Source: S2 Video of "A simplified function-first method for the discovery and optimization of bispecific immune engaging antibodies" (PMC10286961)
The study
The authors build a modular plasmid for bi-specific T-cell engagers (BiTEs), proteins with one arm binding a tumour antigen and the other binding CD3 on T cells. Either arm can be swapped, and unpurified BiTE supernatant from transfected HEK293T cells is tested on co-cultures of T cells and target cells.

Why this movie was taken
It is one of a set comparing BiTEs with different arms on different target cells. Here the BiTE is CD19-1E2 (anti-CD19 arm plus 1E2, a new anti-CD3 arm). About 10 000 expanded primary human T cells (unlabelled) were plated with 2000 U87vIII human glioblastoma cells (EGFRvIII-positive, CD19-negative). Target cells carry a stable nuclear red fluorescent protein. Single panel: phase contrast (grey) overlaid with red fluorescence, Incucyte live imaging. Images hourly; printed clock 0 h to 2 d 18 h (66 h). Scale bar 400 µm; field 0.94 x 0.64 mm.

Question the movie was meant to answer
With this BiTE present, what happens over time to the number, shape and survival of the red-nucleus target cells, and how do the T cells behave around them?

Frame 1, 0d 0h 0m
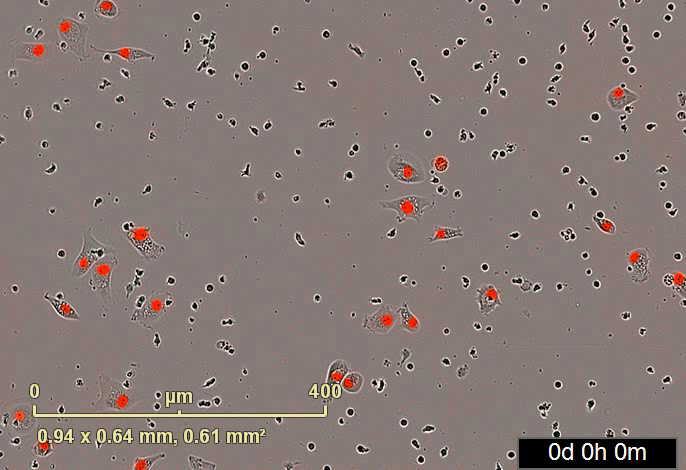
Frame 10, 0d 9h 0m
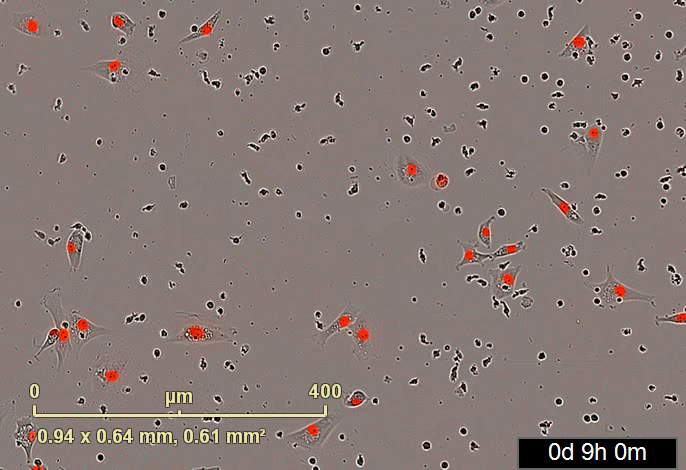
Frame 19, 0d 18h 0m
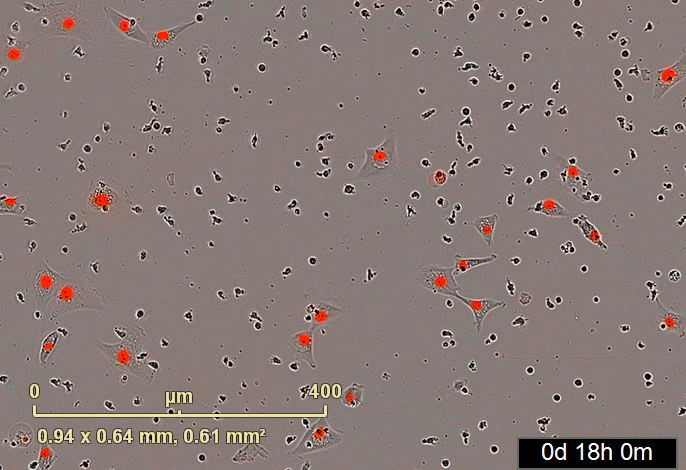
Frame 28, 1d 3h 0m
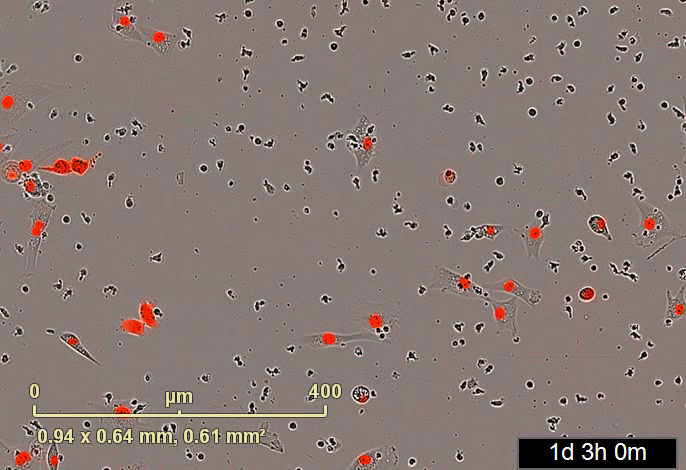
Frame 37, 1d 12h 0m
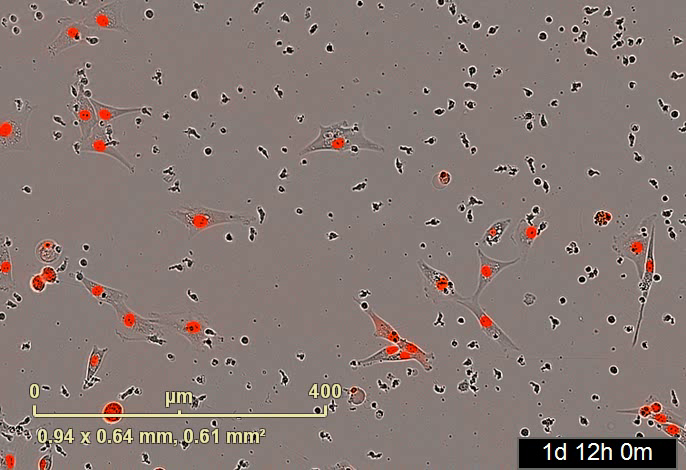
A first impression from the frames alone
One target appears to recover after many hours of T-cell contact and a long rounded phase. Seen: a spread cell gains T cells from about 9 h, contracts with T cells packed on it at 11-15 h and moves to the edge. A cell at that edge rounds with T cells close by at 22-27 h, stays granular but keeps a red nucleus, and has respread by 29-30 h without an obvious division. Inference: hourly positions suggest the two are the same cell, so this may be a sublethal hit with repair, a weak alloreactive engagement or a non-lytic adhesive contact. Other work shows that targets can repair perforin damage. The notes treat these as separate episodes.

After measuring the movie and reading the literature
Tumour cell rounds up twice, then flattens again
One tumour cell followed hour by hour shrank with T cells on it, partly flattened, rounded again for about seven hours and flattened once more, but two neighbours also rounded and flattened, and the movie cannot tell whether T cells caused it.

The test that would decide this, glioma cells imaged without T cells, is not in the paper and could not be run. What follows separates what is seen from what is inferred.

Seen: the contracted cell at 11-15 h and the rounded cell at the left edge at 22-27 h are one cell. Its small nucleus is found in 32 of 32 frames from 0 to 31 h, and enlarged views agree. The first reader's single long rounded phase is really two: contraction at 12-15 h with T cells on it, a partly spread polygon at 17-20 h, a second rounding at 22-28 h, and spreading from 29 h. It did not divide; a neighbour did. Its red label looks compact throughout, although that measure separates only clear cases.

Untested: the cause. Two other small-nucleus cells in the field also rounded and at least partly spread, making three followed, picked by searching. One, cell B, was clear of T cells while round at 5-7 h. But closer viewing weakened it as a control: small bodies touch it at 0, 3-4 and 11-12 h, and T cells sit at its ends around its second rounding at 33 h. The third spread partly and later died under T cells. Nearby T-cell counts point both ways: low in the nominated cell's second rounding (0.5 against 0.90 on average), above average in its first (1.33) and in B's second (1.25). Rounding onsets in this movie were 4 of 187, 2 of 149 and 3 of 87 starts with none, one, or more T cells nearby; in S1, 4 of 246, 7 of 214 and 5 of 179. The events are few and the count misses touching T cells, so a contact effect is neither shown nor excluded.

Real killing, in S3 and S4, looks different: covered targets collapse, red disperses, and among 32 sampled tracks I saw no lasting recovery, though one rounded and elongated once before collapsing.

The paper calls this condition 'no response'; Fig 4F shows the curve overlapping CD19-OKT3, and Fig 3C shows CD19-OKT3 tracking no BiTE. S1 Fig and the reviewer response do not address single cells. Sublethal hits with repair are known from reporter work, and hourly frames could miss them. Glioma rounding without immune cells is known after a knockdown, not in its controls.

I favour reversible shape change not needing T cells (about 55%), with non-lytic contact a serious rival (about 32%) and a sublethal hit less likely (about 10%). The identity and shape change are established for one cell; the immune explanation remains open.

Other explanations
1. Non-lytic T-cell contact or local factors cause contraction (about 32%). For: contacts around A's first contraction and B's second; A 1.33 and B 1.25 objects against 0.90; S1 trend. Against: low count in A's second phase; no clear dose effect in S2. 
2. Sublethal perforin hit with repair, or weak alloreactive attack (about 10%). For: established in solid tumour cells; C rounded under T cells and died. Against: no visible lasting nuclear leak, but hourly frames can miss a leak with median recovery 49 min; killing movies show collapse with red dispersal; no bulk effect, which a rare event would not alter. Untested: no pore, calcium or caspase reporter, no perforin-deficient T cells. 
3. Two cells confused (about 2%). Against: 32 of 32 frames. 
4. Mitosis (about 1%). Against: two phases, compact red, no daughters. 
5. Artefact: jitter and edge clipping explain apparent jumps, not the shape change.

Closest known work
PMC8410835 (opened): CTL give sublethal hits to antigen-positive tumour cells, which mostly survive; NLS-GFP leakage in 25% of contacts, recovery in 75% of events, median 49 min. Same: target survives T-cell contact. Differs: hits shown by reporters; none here. 
PMC3228695 (opened): U343 glioma cells round, bleb and re-stretch without immune cells after SOX2 knockdown. Same: reversible glioma rounding. Differs: knockdown-induced; its control cells did not do it, which weakens it as precedent. 
PMC9288431, PMC13396504, PMC13286362 (search listings only): perforin-damage repair; amoeboid rounded state. 
Left as new: only the descriptive detail of two reversible rounding phases in one U87vIII cell.

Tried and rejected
Phase-texture footprint: merged T cells and neighbours. Dark-plus-halo score: weak, and its tracker lost A at f10-f11. Automated ring candidates (23 in S2, 26 in S1) include scale-bar text, mitoses and T-cell halos, so they are not rates. Load versus later ring change: Spearman -0.16 (598 cell-hours, 40 tracks) in S2 and -0.13 (953, 67) in S1; not used, since hours within a cell are not independent and T-cell halos inflate the starting ring. Its onset counts share the weak ring score and miss T cells within 12 px. My earlier statement that B had no T-cell-sized neighbour was too strong: the close view shows touching bodies. Only the last two frames are duplicated.

